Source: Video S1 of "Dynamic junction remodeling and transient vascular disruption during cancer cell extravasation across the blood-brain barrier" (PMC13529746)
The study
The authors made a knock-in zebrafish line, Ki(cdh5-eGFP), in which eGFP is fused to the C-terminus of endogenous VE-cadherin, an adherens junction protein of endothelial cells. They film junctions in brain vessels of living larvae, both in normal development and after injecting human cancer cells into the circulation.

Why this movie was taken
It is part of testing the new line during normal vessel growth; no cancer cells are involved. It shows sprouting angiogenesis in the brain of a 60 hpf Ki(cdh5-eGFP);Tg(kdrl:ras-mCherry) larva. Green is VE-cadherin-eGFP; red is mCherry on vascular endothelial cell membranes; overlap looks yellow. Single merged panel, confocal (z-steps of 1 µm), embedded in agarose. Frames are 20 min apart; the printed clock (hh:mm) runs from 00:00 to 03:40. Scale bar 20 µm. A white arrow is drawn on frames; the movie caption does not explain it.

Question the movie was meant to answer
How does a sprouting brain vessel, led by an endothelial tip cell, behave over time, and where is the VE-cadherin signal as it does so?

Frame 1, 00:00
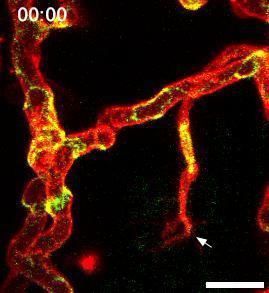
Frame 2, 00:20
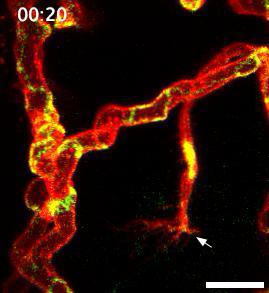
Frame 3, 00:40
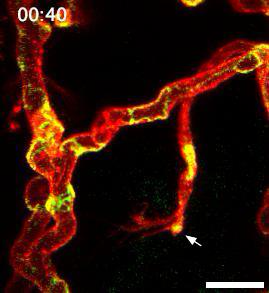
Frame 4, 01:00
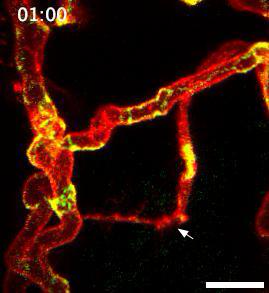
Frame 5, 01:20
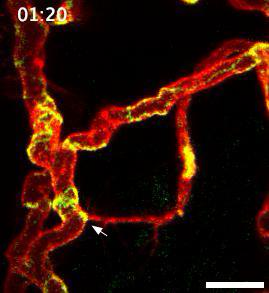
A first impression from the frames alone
The existing link that the new bridge bypasses is constricted and may be starting to prune. Frames: the bridge closes a loop whose other side is this short parent-vessel segment. The segment is irregular, swollen and folded from the start. Its attachment to the target vessel becomes a tight neck capped by VE-cadherin, and at 03:40 it looks almost like a rounded, nearly detached end. Its calibre fluctuates (wider at 02:20, narrow again later) while the bridge inflates to about 9 µm. Known: brain capillaries in zebrafish prune loop segments with low or variable flow. Inference: one link is being built while its parallel partner is lost. Because the constriction is visible before the bridge opens, a poorly perfused segment could be what favoured the new route, rather than the bypass starving it. The notes mention the calibre changes but not this coupling.

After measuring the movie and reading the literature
Bypassed brain vessel is kinked, not visibly thinning
In the one movie that shows it, the older link beside a newly formed zebrafish brain vessel looks pinched where it joins its neighbour, but over 3 h 40 min its outer width there stays near 6–8 µm instead of thinning to a thread like the one vessel the authors filmed being pruned; whether its inside was open could not be seen.

What could not be tested comes first: this is one vessel segment in one larva, in a merged projection without a flow or plasma marker, ending at 03:40. Whether its lumen was open, and whether it later regressed, is unknown.

A sprout in the larval brain reaches a neighbouring vessel and opens into a bridge, closing a loop with a short older segment of its parent vessel. The first reader saw that segment as constricted at its root and perhaps starting to prune.

The shape is real. The segment is kinked in all 12 frames, and its root sharpens from a flared join, 9.0 µm across, to about 7 µm. A band bright in membrane and VE-cadherin lies across the root in all six frames profiled.

A closing neck is not seen. The outer width at the root dips from 7.6 to 6.3 µm and ends at 8.4 µm, without a trend in eight of nine threshold settings. The ninth shows a fall to about 2.5 µm; filling dark interior gaps removes it, so I take it as dim lumen splitting the mask. The neck is at most 14% narrower than the rest of its own tube. The authors' pruning vessel, measured identically, falls to zero by frame 15 in nine of nine settings, with a visible thread and a point-like junction. Meanwhile the bridge grows from 4.8 to 10.3 µm over frames 9–12.

One result goes against a simple open root. The band across the old root is unbroken in four of four late frames and stays bright in membrane signal, whereas at the bridge's root the membrane signal under the VE-cadherin peak fades in frames 11–12 as that vessel widens. Lumen closure behind a normal outer width therefore remains possible, and I give early pruning about 25%. Flow is known to drop about 142 minutes before diameter in this tissue, so the movie may be too short. My preferred reading, at about 60%, is a kinked capillary with a reshaped branch root, exaggerated by folding in projection; the cause of the kink is untested. The idea that a weak link favoured the new route is not supported: the sprout is already present when the root is broadest.

In the passages read, the source paper discusses only the sprout in this movie; Figure 2 could not be opened. The general coupling is published. Chen and colleagues report new midbrain segments joining midway and shunting flow, with one part later pruned in some cases, n=6. Kochhan and colleagues show rerouting and regression in an eye vessel. Nothing established here goes beyond them.

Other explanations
1. Early pruning or lumen closure before outer calibre falls, about 25%. For: unbroken red+green band that persists while the bridge root's red band fades; loop-forming segments are preferred pruning targets in this tissue and velocity falls 142±27 min before diameter (PMC3419171), so this movie may be too short. Against: no thinning, no thread, no point-like junction as in Video 2. Needs z-stacks, tracer, longer filming: cannot be run.
2. A weak or poorly perfused link favoured the new route (first reader), about 5%. For: the neck's narrower phase (frames 4–6) precedes bridge inflation. Against: the dip is about 1–1.5 µm, and the sprout is already present in frame 1, when the root chord is broadest. Flow: cannot be tested.
3. Two vessels merely crossing at different depths, about 10%. For: single projection; overlapping layers in frames 1–4. Against: the arm's outline runs into the target's wall in the frames outlined. Depth: cannot be tested.

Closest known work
Nearest: PMC3419171 (Chen 2012, zebrafish midbrain; passages opened). Same: loop segments with low/variable flow are pruned; new segments joining existing ones midway divide them and shunt flow, and one part was finally pruned in some cases (n=6, unpublished data). Differs: flow measured and pruning completed there; neither here.
PMC3795766 (Kochhan 2013, zebrafish eye; passages opened): a sprout joins a perfused tube, flow reroutes, the older branch prunes, its junctional ring constricts to a point. Differs: eye vessel, pruning completed.
PMC4401649 (Lenard 2015; passages opened): pruning types I/II; discusses the fusion-made 'T-junction' that leads to regression in eye and trunk.
PMC4401640 (Franco 2015): abstract opening only, not opened.
Left as new: nothing established; one unfinished example with unknown outcome.

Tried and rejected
Background-to-background distance on Video 2 failed because the two regions joined; replaced by a widest-path bottleneck. In a check the control lacked the hole-filling used for the neck; rerun identically in a check. An apparent rest-arm width of 3.7–4.5 µm at frames 11–12 is probably a misplaced seed, since the profile gives 6.3–11.1 µm there. Bridge bottleneck broke at frames 11–12 for T=70 and above, so column widths were used. Correlation of neck with bridge width (frames 4–12) is 0.49 to 0.76 in 8 of 9 settings but -0.81 in the ninth; with 9 points from one vessel it is not used as a claim. Neck blob area and hull are too noisy to decide.

